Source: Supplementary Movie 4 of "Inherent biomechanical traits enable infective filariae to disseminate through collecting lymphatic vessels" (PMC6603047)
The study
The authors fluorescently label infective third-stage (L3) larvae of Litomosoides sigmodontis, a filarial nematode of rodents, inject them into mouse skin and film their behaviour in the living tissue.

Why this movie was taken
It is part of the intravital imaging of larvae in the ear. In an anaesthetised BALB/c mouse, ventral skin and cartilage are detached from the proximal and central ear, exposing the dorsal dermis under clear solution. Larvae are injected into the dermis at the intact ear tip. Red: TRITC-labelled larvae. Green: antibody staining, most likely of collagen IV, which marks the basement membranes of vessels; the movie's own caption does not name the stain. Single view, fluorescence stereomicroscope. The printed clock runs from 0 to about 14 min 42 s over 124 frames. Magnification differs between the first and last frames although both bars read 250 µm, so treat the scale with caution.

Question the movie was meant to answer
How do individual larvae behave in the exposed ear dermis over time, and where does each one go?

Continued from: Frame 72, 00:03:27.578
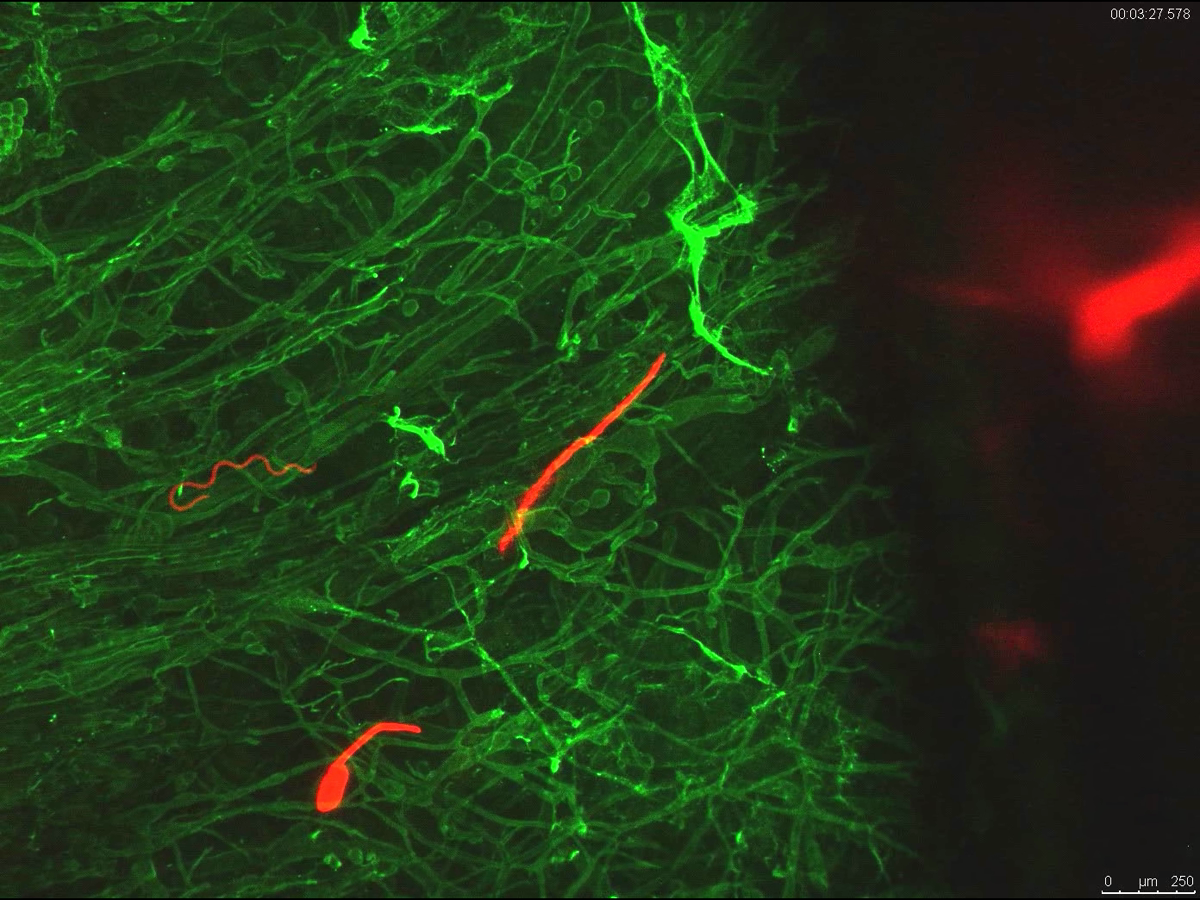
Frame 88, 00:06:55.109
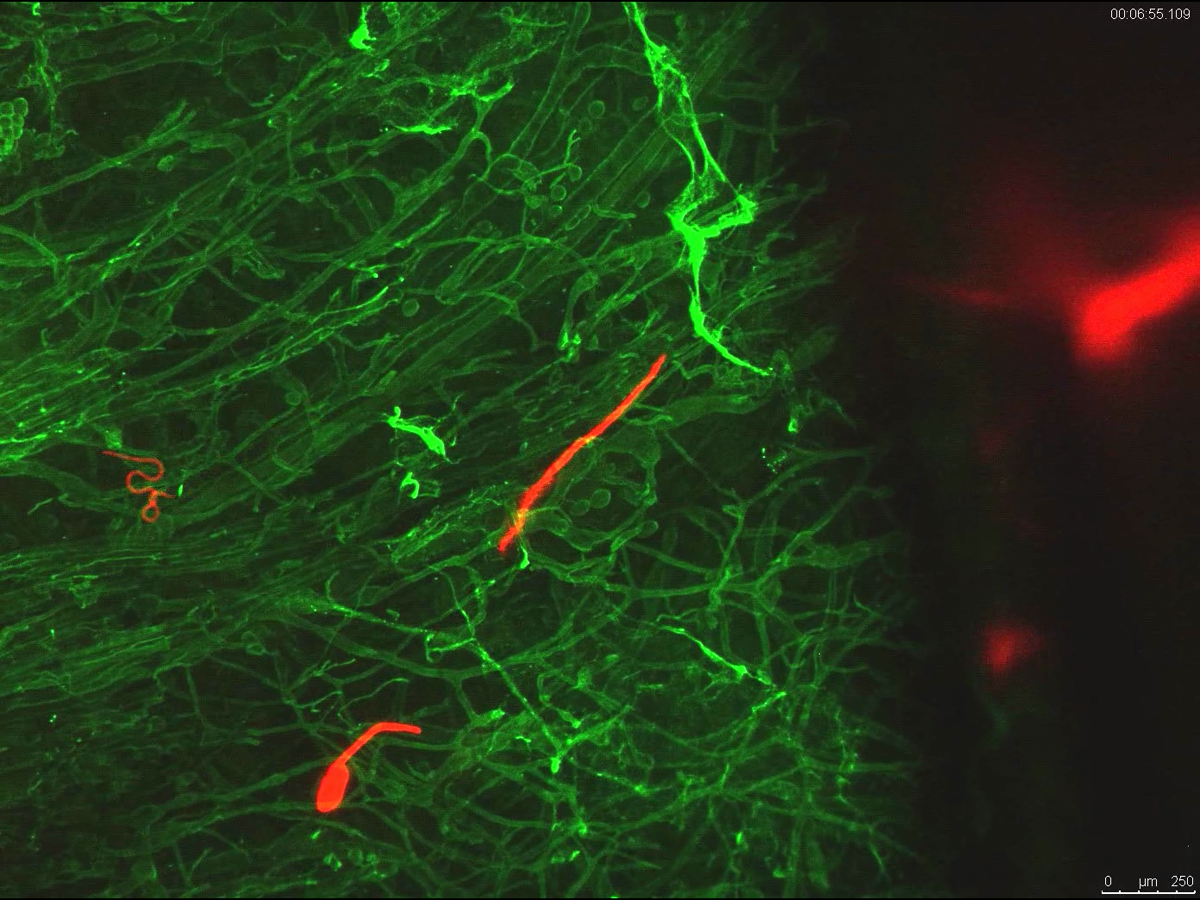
The thin larva is still shuttling between the small stained fragment and the dermis farther from the margin, but its route now looks searching rather than fixed. It bunches its far end at 4:06, heads back by 4:32 and coils against the fragment's upper side at 5:11. It then crawls away and by 6:55 has looped up slightly beyond its 3:27 position, roughly one visible straight-larva length from the fragment. Travel thus takes under two minutes each way, and bunching at the turns probably reflects bending against resistance. Whether it turns its head or reverses its muscle waves is unresolved.

Most passes run roughly along the grain of the stained strands, so tissue architecture probably channels the crawling. They do not retrace one line, however: successive passes lie up to several body widths apart, and the last loops spread across several strands. This weakens a narrow vessel or single track, though a wide lymphatic or loose matrix space remains possible.

The straight and hooked larvae stay put. Beyond the margin, the diffuse TRITC patch has grown more compact without advancing; it may be a larva flexing in place.

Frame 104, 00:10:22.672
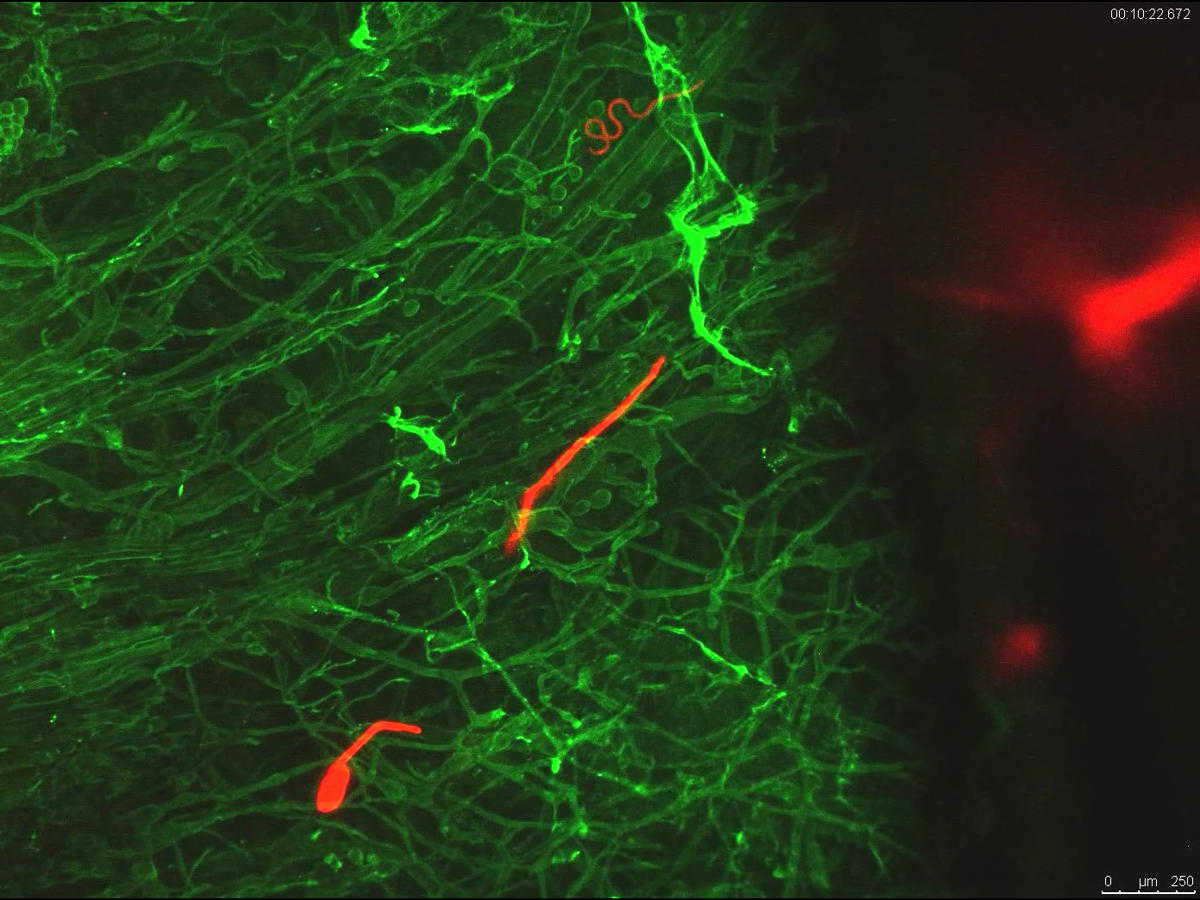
The thin larva has broken out of its shuttling and crossed the dermis to the upper arm of the branched, probably vascular segment. It heads back toward the small fragment by 7:34, but passes above it around 8:38 instead of turning there, so my idea of an obstacle at that end no longer fits. It then keeps going, covering about two and a half visible straight-larva lengths overall in three and a half minutes. The larva probes with an extended front end, then gathers its body into loops near 9:17 and 9:43, probably bracing against the matrix.

For most of this run it holds a steady heading, oblique to or roughly along the grain of the stained strands, as expected of interstitial crawling guided but not confined by fibres. Only at the end does it cut across a structure: its extended end now overlaps the branched arm and projects past it, which looks more like passing over or under than entry, though depth is unresolved.

The straight larva bends its lower end slightly, confirming it is alive; the hooked one stays inert. Beyond the margin, the diffuse patch broadens into a faint ring, then compacts without advancing, probably a larva flexing in place.

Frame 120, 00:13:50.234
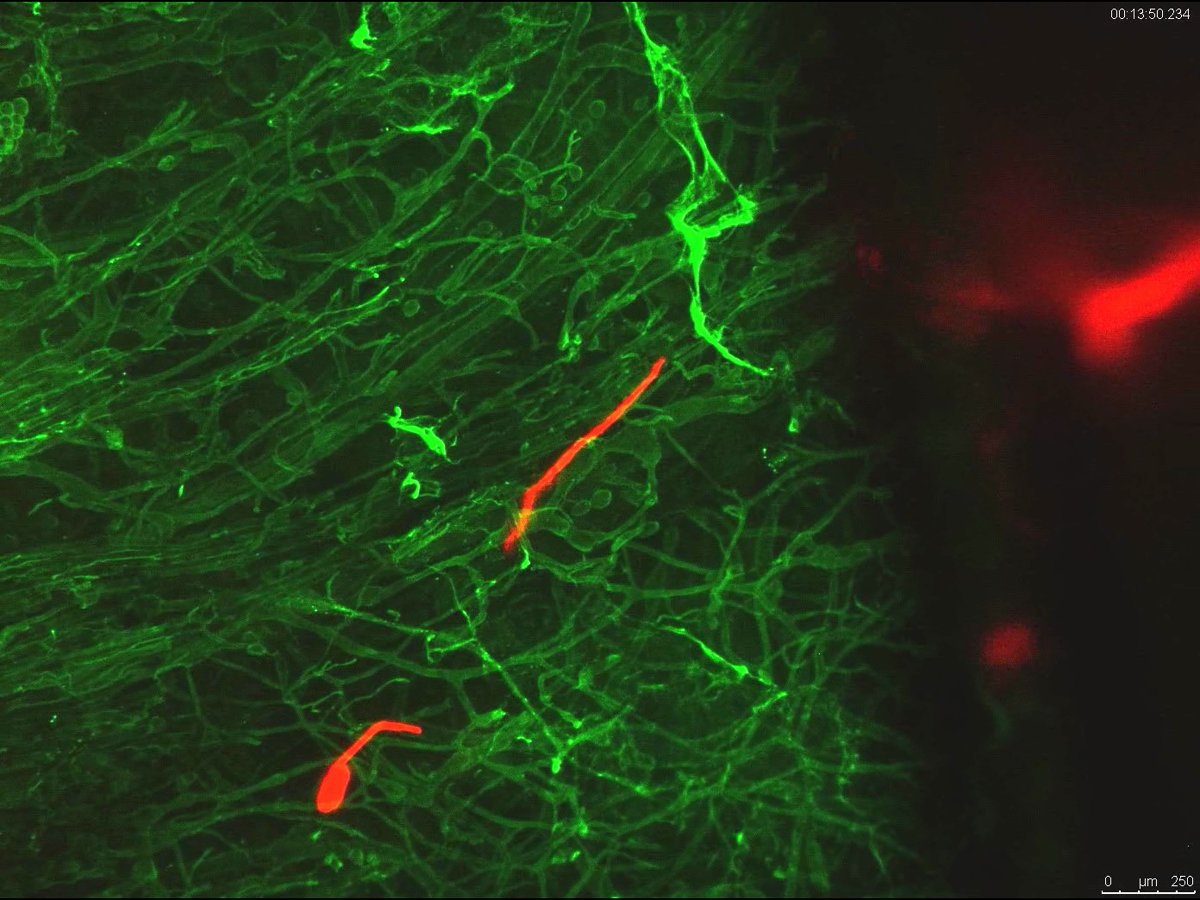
The thin larva has crossed the branched, probably vascular segment and left the exposed dermis, ending up back at the margin near where the third larva first came in. It draws its looped body past the upper arm by about 11:27, stretching out in shallow waves on the far side. Because it crosses the arm steeply without following it, passing over or under now looks much more likely than vessel entry. It then turns at the margin and is almost out of view by 12:32 to 12:45. It comes back along the margin toward the main TRITC strand from about 12:58, with a long stretch of its body visible at 13:24 and tightly looped at 13:37. By 13:50 only a small, dim coil shows just beyond the margin, about half a body length from the third larva's entry point. The steps between these positions are short, so it is very probably the same animal, now dimmed by overlying tissue.

Its vigorous crawling has therefore brought wide exploration but no steady progress away from the injection side, as expected of searching without a strong directional cue.

The straight and hooked larvae stay put. Beyond the margin, the main strand holds its place while its faint side extension brightens and broadens from about 12:20 and the separate patch changes shape, probably larvae flexing in place.

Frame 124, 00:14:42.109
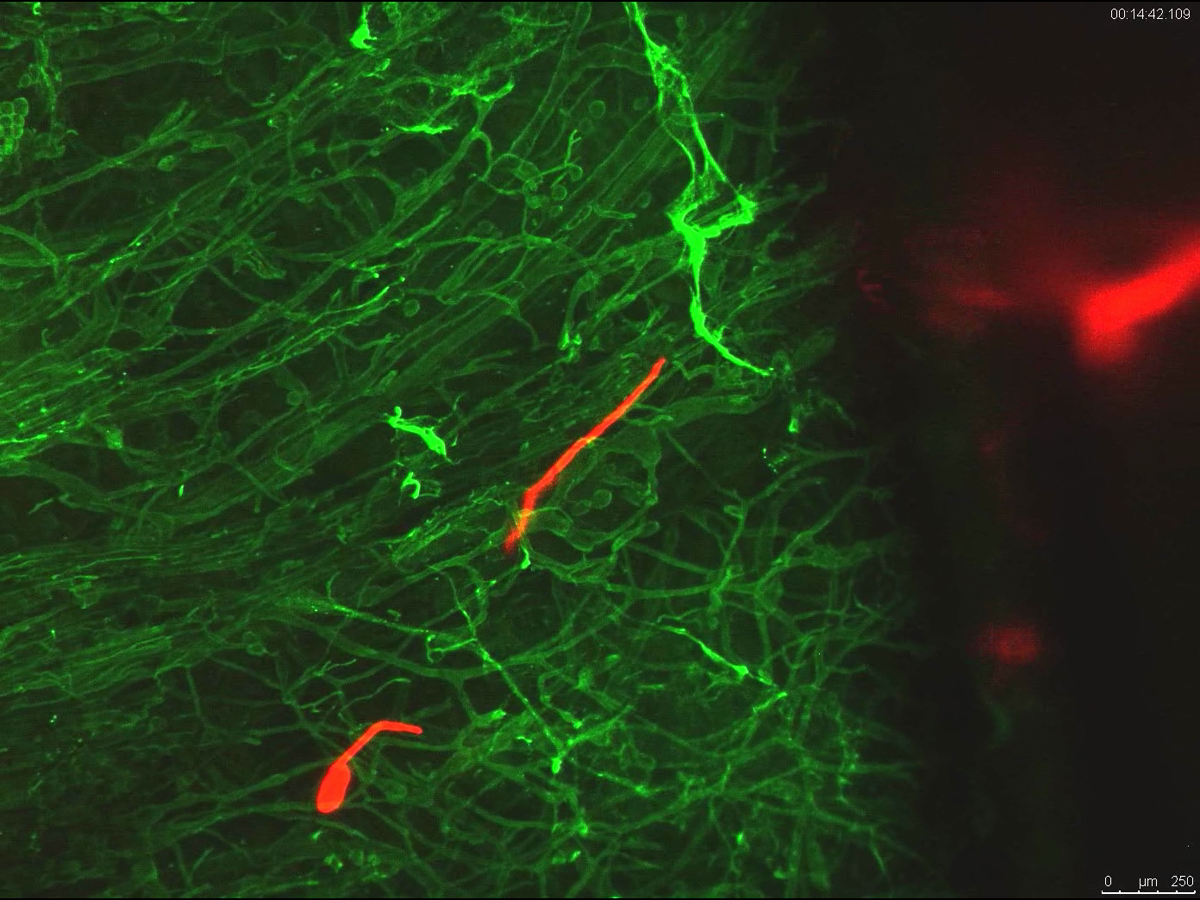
The thin larva, whose path leads continuously to the faint trace just beyond the margin, keeps bending there without returning to the exposed dermis. Its small dim coil shifts slightly back and forth along the margin and by 14:42 has become a few short faint streaks, as expected if loops pass in and out of view beneath covering tissue. The signal is too weak to show its whole body or heading.

Beyond the margin, the broadened glow beside the main strand persists, and the separate TRITC patch alternates between compact and broad without advancing, which fits larvae flexing in place; the main strand holds still. The straight and hooked larvae do not change, and the stained network is steady.

The film therefore ends with very unequal outcomes: one larva explored widely and went back, one slid briefly and then mostly paused, and one never moved, perhaps injured or trapped. No larva visibly entered or followed a vessel for long, although a single view without a lymphatic-specific marker cannot exclude it.

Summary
Infective larvae crawl through dermis by bending a pressurised, muscular body against surrounding matrix, and in this ear they differed greatly in activity. The clock restarts twice, giving three takes with unknown gaps. In the first, a straight larva slid along its own axis by about a quarter of its visible length within roughly 11 seconds, then stopped (to 0:56). It stayed paused, flexing slightly, through the last two takes. A hooked larva never moved. In the second take, a thin larva uncoiled at the margin (from about 0:54) and passed the knob of the branched, probably vascular segment. It lay briefly beside the segment's lower branch, crossed it by about 2:23, and coiled over the straight larva (to 3:41). In the third, a thin larva of matching length, probably the same one, shuttled between a small stained fragment and dermis farther from the margin (0:00–6:55), mostly along the grain of the stained strands. It then crossed the dermis to the branched segment (10:22), passed over or under it (about 11:27) and returned along the margin (12:58–13:37). A dim coil just beyond the margin at 13:50 is very probably this animal. Larvae beyond the margin appeared to flex without advancing.

The scale bars disagree: the tissue is enlarged 1.6-fold from take two to take three, yet the bar gets shorter. Take three's bar makes the thin larva about 650–700 µm long, similar to larvae in the paper's other movies, whereas take two's gives about half that. On take three's bar the thin larva averaged roughly 9 µm/s.

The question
The movie answers the question partly. Behaviour is clear for the larvae in the exposed dermis: one slid briefly and then paused (first take, 0:00–0:11, then both later takes), one stayed inert throughout, and one explored widely with reversals (third take, 0:00, 3:27, 6:55, 10:22). Final positions are clear for the straight and hooked larvae at 14:42. The thin larva can be followed to just beyond the margin, but its identity across the restarts is inferred. No larva visibly entered or followed a vessel for long, but a single view without a lymphatic-specific marker cannot exclude it. Nor can it show whether the thin larva was within the dermis or on its exposed surface. Three larvae in one ear cannot establish typical behaviour.

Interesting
1. The most active larva is thin and less bright, whereas the straight and hooked larvae are about twice as thick and partly saturated, the hooked one with a swollen end. Injured larvae may take up more TRITC, and the swelling could be leaked body contents or a tight coil. Confidence is low, because saturation and blur can make a worm look thicker, and labelling was reported as uniform between live larvae in related work (PMC6978462). Varying the dye dose, adding a viability stain and taking confocal stacks would test this.

2. The thin larva often bunches or coils where it turns (third take, 4:06 and 5:11), and when travelling it usually extends its leading end while the trailing end is looped. Coiling may brace the body while the leading end samples a new direction. The association is moderately certain, its function is not. Fast three-dimensional imaging in gels of graded stiffness, with and without a chemical gradient, could separate steering from mechanical blockage.

3. The stained network shows no displacement along the larva's route beyond that seen elsewhere, and no visible gaps. Larvae may slip through compliant, mostly unlabelled matrix and spare basement membranes, or this larva may have crawled partly on the exposed surface. In related work, larvae placed on exposed dermis could probe but not enter it (PMC6978462). Confidence is low to moderate. Optical sectioning with second-harmonic imaging of fibrillar collagen would fix its depth, and protease inhibitors would then show whether larvae push fibres aside or digest them.

